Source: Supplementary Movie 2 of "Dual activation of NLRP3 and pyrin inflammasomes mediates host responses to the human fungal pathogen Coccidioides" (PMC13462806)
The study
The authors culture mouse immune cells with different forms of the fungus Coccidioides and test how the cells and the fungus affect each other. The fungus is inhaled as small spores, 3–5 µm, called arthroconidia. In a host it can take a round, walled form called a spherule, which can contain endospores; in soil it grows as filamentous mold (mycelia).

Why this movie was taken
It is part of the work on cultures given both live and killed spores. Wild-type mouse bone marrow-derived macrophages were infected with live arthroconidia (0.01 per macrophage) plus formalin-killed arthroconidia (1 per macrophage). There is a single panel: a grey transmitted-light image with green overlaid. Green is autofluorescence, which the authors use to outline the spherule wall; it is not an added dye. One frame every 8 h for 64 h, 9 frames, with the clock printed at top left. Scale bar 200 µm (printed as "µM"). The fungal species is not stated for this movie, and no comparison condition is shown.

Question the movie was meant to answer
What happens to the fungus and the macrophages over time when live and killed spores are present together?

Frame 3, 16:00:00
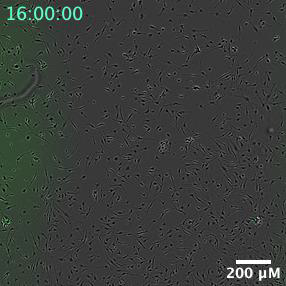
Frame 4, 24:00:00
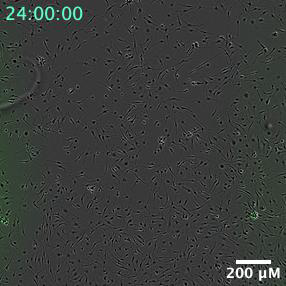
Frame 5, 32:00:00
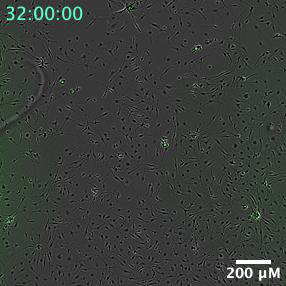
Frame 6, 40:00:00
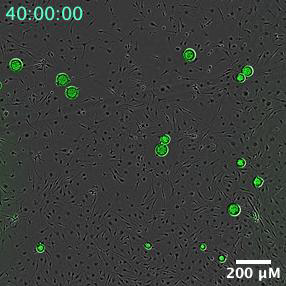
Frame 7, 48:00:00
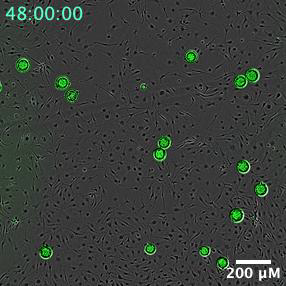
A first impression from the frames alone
Abrupt appearance of large spherules in one 8 h interval. Ten of fifteen walled bodies at 40 h, some about 75–80 µm, lie where no autofluorescent or round body was evident at 32 h. If they grew in place, enlargement must be very fast after a long hidden phase, and the autofluorescent wall must appear late and suddenly. The alternative is that some spherules grew elsewhere, suspended or out of focus, and settled into view. A broad curved out-of-focus strand at the upper left, present through 32 h, is absent from 40 h, so the optical or fluid conditions may also have changed. The macrophage foci at both sides keep their positions, so the field itself did not jump.

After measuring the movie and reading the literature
Spherules seem to appear suddenly between two frames
Fifteen fungal spherules seem to pop up within 8 hours, but most are best explained by ordinary growth from tiny, hard-to-see bodies, filmed too sparsely and with a clock that disagrees with the paper's own figure by 8 hours.

What cannot be tested comes first: there are no z-stacks, no frames between 32 and 40 h and no raw timestamps. Growth in place is therefore unseen at 10 of the 15 sites, and the true length of the interval is uncertain.

The observation holds. No strong spherule fluorescence is present through clock 32 h; at 40 h there are 15 bodies and part of another. Five of 15 sites carry weak green foci at 32 h, and ten do not differ from random positions. In transmitted light alone, a disc is detected at 14 of 15 sites at 40 h and 0 of 15 at 32 h, so large focused bodies were not simply unlit. Only two of the ten silent sites hold bodies near 75-80 µm; the others are about 40-60 µm.

Ordinary enlargement is the best account. Nine of 15 bodies widen between 40 and 48 h, four clearly by two measures; four stay level and two narrow, as expected if large bodies slow down, though this is inference. In the endospore movie 15 of 15 linked objects widen in the first interval after they appear, and 10 of 15 testable positions had a green precursor. A lone spherule there grows at about 3 µm/h. Settling is not excluded, especially for the two large silent-site bodies.

The clock is in dispute. All three panels of Fig. 5A show the upper-left part of this field. The 0 h panel matches the first movie frame, but the 48 h and 72 h panels match frames clocked 40 and 64 h. One scan may be missing before clock 40, or labels may be wrong. The killed-spore dose also differs, 0.1 against 1. Back-extrapolation favours a longer gap, because a 75 µm body should have been about 50 µm and visible eight hours earlier, but this assumes near-linear growth, and Movie 3 shows growth slowing with size. Cell-pattern decorrelation gave conflicting answers. Movie 3's own jump coincides with a field displacement, so its interval is doubtful too.

The paper reports spherules at 48 h and plots area only from 40 h. The nearest paper opened, PMC13251436, already follows this transition hourly. What might be new is a brief burst above 5.5 µm/h, but it rests on at most three bodies and a disputed clock. Imaging every 15-30 min from 24 to 42 h with z-stacks and recorded timestamps would settle it.

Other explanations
1. Genuine fast burst within a true 8 h (about 35%; a form of in-place growth, so it overlaps the main reading). Sites A, B and K would need roughly 5.5-6 µm/h or more, above most rates measured later (Movie 3 28-32 h: 2-5 µm/h in lone small bodies). For: early growth is faster than late; one Movie 3 body goes from about 15 to 42 µm in a printed 4 h. Against: that interval has a (-8,20) px field shift and excess decorrelation (0.185 against 0.324 before and 0.230 after), so its length is doubtful.
2. Settling or drifting in (about 10% for A and K, less for the rest): not excluded without z-stacks, and bodies do move about 4-7 px relative to cells after 40 h. Against: graded sizes, precursors at 5 of 15 sites, later widening of 9 of 15.
3. Focus or display change (about 3%): grey mean and cell sharpness are steady; left-edge green background falls from 14 to 6.5, which would not create signal. The strand resembles those in Movie 1 at time 0, probably out-of-focus material.
4. Autofluorescence switching on in already large, focused bodies (about 2%): 0 of 15 sites show a disc in transmitted light at 32 h, against 14 of 15 at 40 h.

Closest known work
PMC13251436 (opened, passages) is nearest: hourly imaging of arthroconidia with mouse macrophages for 3 days, many becoming spherules, mean 54 µm on day 3 at MOI 0.01. Same system and transition; no killed spores, and in the passages read diameter is given only at the end. PMC11776725 (opened, abstract): its earlier abstract. PMC12077801 (opened, passages): without macrophages, swelling in about 25% at 8 h, early spherules by day 1, growth to day 3 when endospore release begins. PMC11774042 and PMC9015156, opened in passages: spherulation and isotropic enlargement. Left as new: only a per-body enlargement rate (about 3 µm/h), not found in the passages read; a small, unsurprising addition.

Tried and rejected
Field jump or splice at 32-40 h: rejected. Locating a missing scan by decorrelation: per-pair tiles suggested it (0.157 against 0.201 and 0.287), common tiles did not; inconclusive. Display rescaling: no support. Rim diameters for E-H and M (and dark rings of N) jump to a neighbour or outer ring and were not used; I do not claim that all bodies grew after 40 h. Disc test missed N, the smallest by several measures, so bodies of that size could be missed at 32 h as well. The strand as a cause: no support.

